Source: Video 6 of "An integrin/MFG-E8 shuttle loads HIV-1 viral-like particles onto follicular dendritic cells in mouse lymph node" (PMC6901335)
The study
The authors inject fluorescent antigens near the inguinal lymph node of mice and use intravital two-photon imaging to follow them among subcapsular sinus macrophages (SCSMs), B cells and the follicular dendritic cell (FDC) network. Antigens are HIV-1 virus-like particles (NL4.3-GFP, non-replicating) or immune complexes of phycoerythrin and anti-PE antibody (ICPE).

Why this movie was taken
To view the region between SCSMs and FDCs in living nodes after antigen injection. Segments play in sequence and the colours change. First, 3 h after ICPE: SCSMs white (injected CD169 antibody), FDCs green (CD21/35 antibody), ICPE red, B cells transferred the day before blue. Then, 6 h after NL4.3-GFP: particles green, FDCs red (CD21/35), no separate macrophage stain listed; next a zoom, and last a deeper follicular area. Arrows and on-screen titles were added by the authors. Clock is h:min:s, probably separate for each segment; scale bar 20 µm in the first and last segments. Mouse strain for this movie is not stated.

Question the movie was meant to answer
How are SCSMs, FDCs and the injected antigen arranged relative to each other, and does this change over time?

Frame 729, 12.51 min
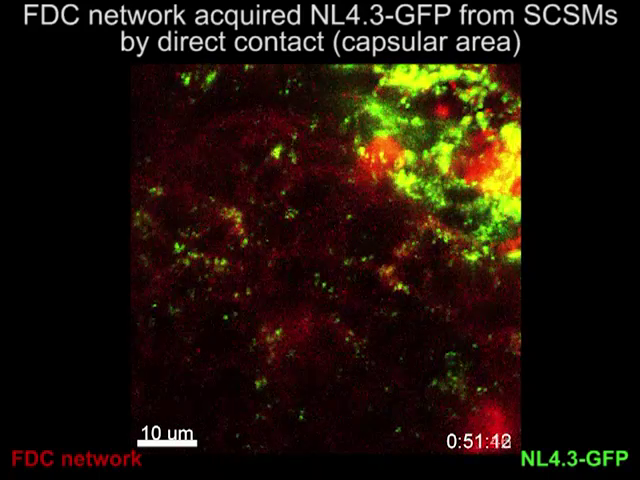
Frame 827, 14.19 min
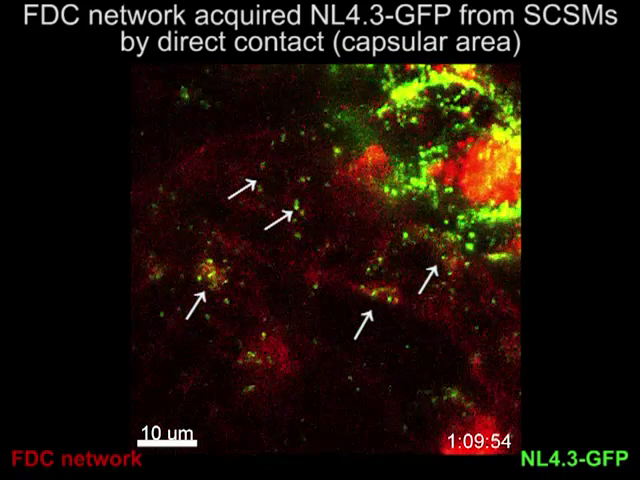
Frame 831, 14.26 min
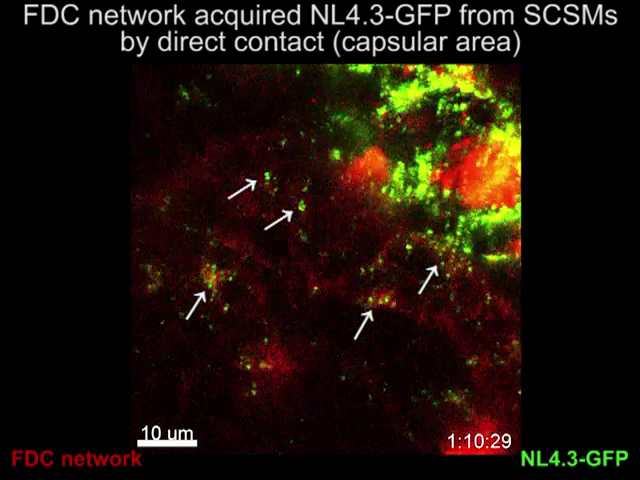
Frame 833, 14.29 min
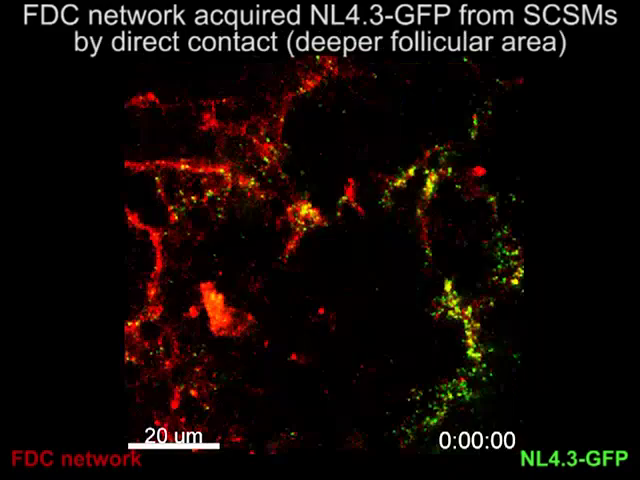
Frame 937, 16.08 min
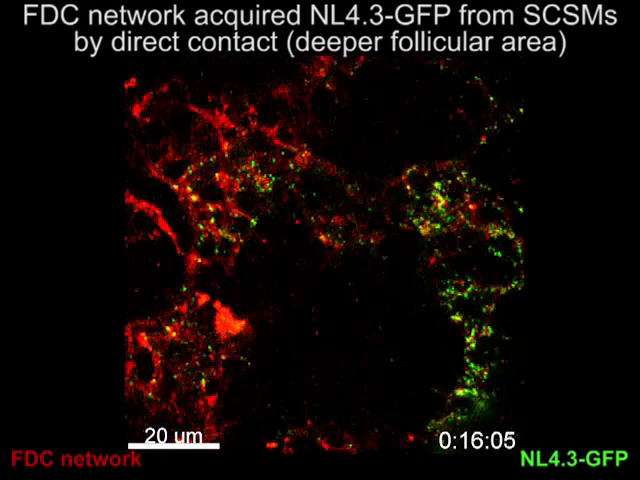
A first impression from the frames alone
CD21/35 label and particle load look partly complementary across the FDC network. In the frames, thick strongly labelled CD21/35 strands carry few NL4.3-GFP dots, while the most heavily dotted branches are thin and weakly labelled; overlap is greatest on the strand and node between them. The notes explain this by access. Another inference is competition: an injected CD21/35 antibody could block or mask complement receptors, or receptors occupied by particles could bind less antibody. If so, the label itself would shape where antigen appears. Particle-rich CD21/35-low branches could also be non-FDC stroma or macrophages. The antibody clone and the order of injection are not given, and more dots appear on the labelled side late in the segment, so the pattern is not absolute.

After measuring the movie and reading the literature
Particle-rich branch carries little follicular network label
In one deep lymph-node field, virus-like particles are densest on a branch that carries little label for follicular dendritic cells, but within the well-labelled network the particles mostly sit where the label is stronger, so the split is regional and does not suggest that the label keeps particles away.

What cannot be tested comes first: this segment has no macrophage or stromal marker and no antibody-free control, so neither the identity of the particle-rich branch nor the cause of the pattern is shown. Everything below is one field, about 15 distinct images from 17 sampled frames.

A CD21/35-bright mesh lies on the left and a particle-dotted column on the right. The column has more GFP spots per network area in 17 of 17 frames (9.4-11.3 against 3.1-4.5 per 1000 px) and less red. The reader's bare strand is real too: the bright left-edge strand has a third of the spots found on equally bright mesh (2.1 against 6.2, lower in 17 of 17).

It does not extend to a rule that label and particles are complementary. In the left mesh and in the middle, label measured around spots, with the spots masked out, is higher than the network average in 17 of 17 frames each. In the column there is no relation (9 of 17). Thicker strands are not generally emptier. Some measurements point the other way: density dips at the very brightest label in all three regions, and in the column it falls above mid-level label, on few detections. Channel mixing is considerable, and after a severe correction the left stays positive while the right is near zero.

The competition idea gains little. General Methods inject 7E9 or 8C12 about 1 h before imaging, so if followed here particles had about 5 h first. Sections stained after fixation are unevenly loaded too (one image by eye). Video 8, the only other testable movie, shows spots rising overall with label in 4 of 4 frames, though not smoothly and with mixed colours. Blocking complement receptors beforehand does stop FDC capture (PMC9113581), so the mechanism is possible, but this movie does not show it. Receptor masking within the column is not excluded.

The most ordinary reading is a particle-bearing structure of low CD21/35, perhaps macrophage process, CD169+ debris or peripheral branch, next to FDC mesh still filling unevenly. The source paper shows depth-limited loading, CD169+ material in follicles and FDC density that varies within follicles. Uneven antibody penetration is the main technical rival.

The paper shows this field but does not plot or discuss the relation in the passages read. What is left as new is a measured regional split in one field. A CD169 or FDC reporter, bleed controls, and imaging without injected antibody would decide it.

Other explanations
1. Injected antibody excludes particles: about 6%. TEST NEEDED: same node without antibody, or antibody before versus after; cannot be run. FOR: left-edge strand sparse (17 of 17), dip at brightest label in 3 of 3 regions; pre-treatment with 4B2 stops FDC capture (PMC9113581). AGAINST: spots sit on higher label, left and middle 17 of 17; general Methods put antibody about 1 h before imaging, i.e. about 5 h after particles if followed here; sections stained only after fixation are also unevenly loaded (Fig 1D box 2, 1 image, by eye). It could still alter loading during the last hour.
2. Particles occupy or mask receptors, lowering label: about 8%. FOR: order of injection allows it; right density falls at label above 60 (few detections). AGAINST: no label deficit round spots in left or middle (17 of 17 opposite); right 9 of 17 is neutral, so it is not excluded in the column.
3. Uneven antibody penetration, depth or focus: about 13%. FOR: deep field, injected label; Video 8 label is strongest near the sinus, though FDC density could give that. AGAINST: right-side puncta are sharp. TEST NEEDED: a uniform FDC reporter; cannot be run.
4. Channel bleed or display scaling as the whole cause: about 5%. It makes much of the yellow and inflates raw rho, but cannot make green and red regionally opposite. Remaining about 3%: other.

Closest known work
Nearest, opened: PMC6901335 (source). Same movie; shows uneven FDC loading and CD169+ follicular deposits. Left as new: only the measured regional split and the absence of a general inverse relation, in one field.
PMC9113581 (passages opened): CR2/CR1 block with 4B2 before challenge stops immune complexes and FMDV reaching splenic FDCs; cites 7G6 blocking HIV; 7E9 binds a different epitope and is used there as the FDC detector. Same idea; differs in pre-treatment and antibody; does not test 7E9 as a blocker.
PMC4358226 (passages opened): tumour antigen overlaps anti-CD35 almost completely, including with injected tracer; opposite of complementarity, but after weeks.
PMC5511153 (not opened, abstract): 50-90% of follicular antigen co-localises with FDCs.
PMC3365896 (not opened, abstract): SCSM fragmentation and CD169+ blebs, a lead only.

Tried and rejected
Pixel rho including background (0.69-0.75): driven by shared black background. Raw within-network rho: inflated by bleed (right slope about 0.6 at lag 0). Bleed-corrected rho: over-severe by construction, so near-zero on the right is not independence. Pooled-network corrected rho is near zero (+0.03 to +0.12) because regions oppose. Mask made from either channel: falsely makes unlabelled pixels look particle-rich; replaced by whole-area and label-only counts. Strand thickness: no consistent trend. Column profiles of red and green correlate +0.03, so there is no smooth inverse gradient. Video 8 count repeated after regressing green on blue: same direction, non-monotonic (e.g. frame 180 has 3.2, 1.8, 5.8 in its top bins). In the first Video 8 pass, frame 300 fell at the sinus edge (3.4 to 1.5). My earlier statement of no label deficit round dots had not been tested directly; it now has been. Fixed sections were judged by eye only.

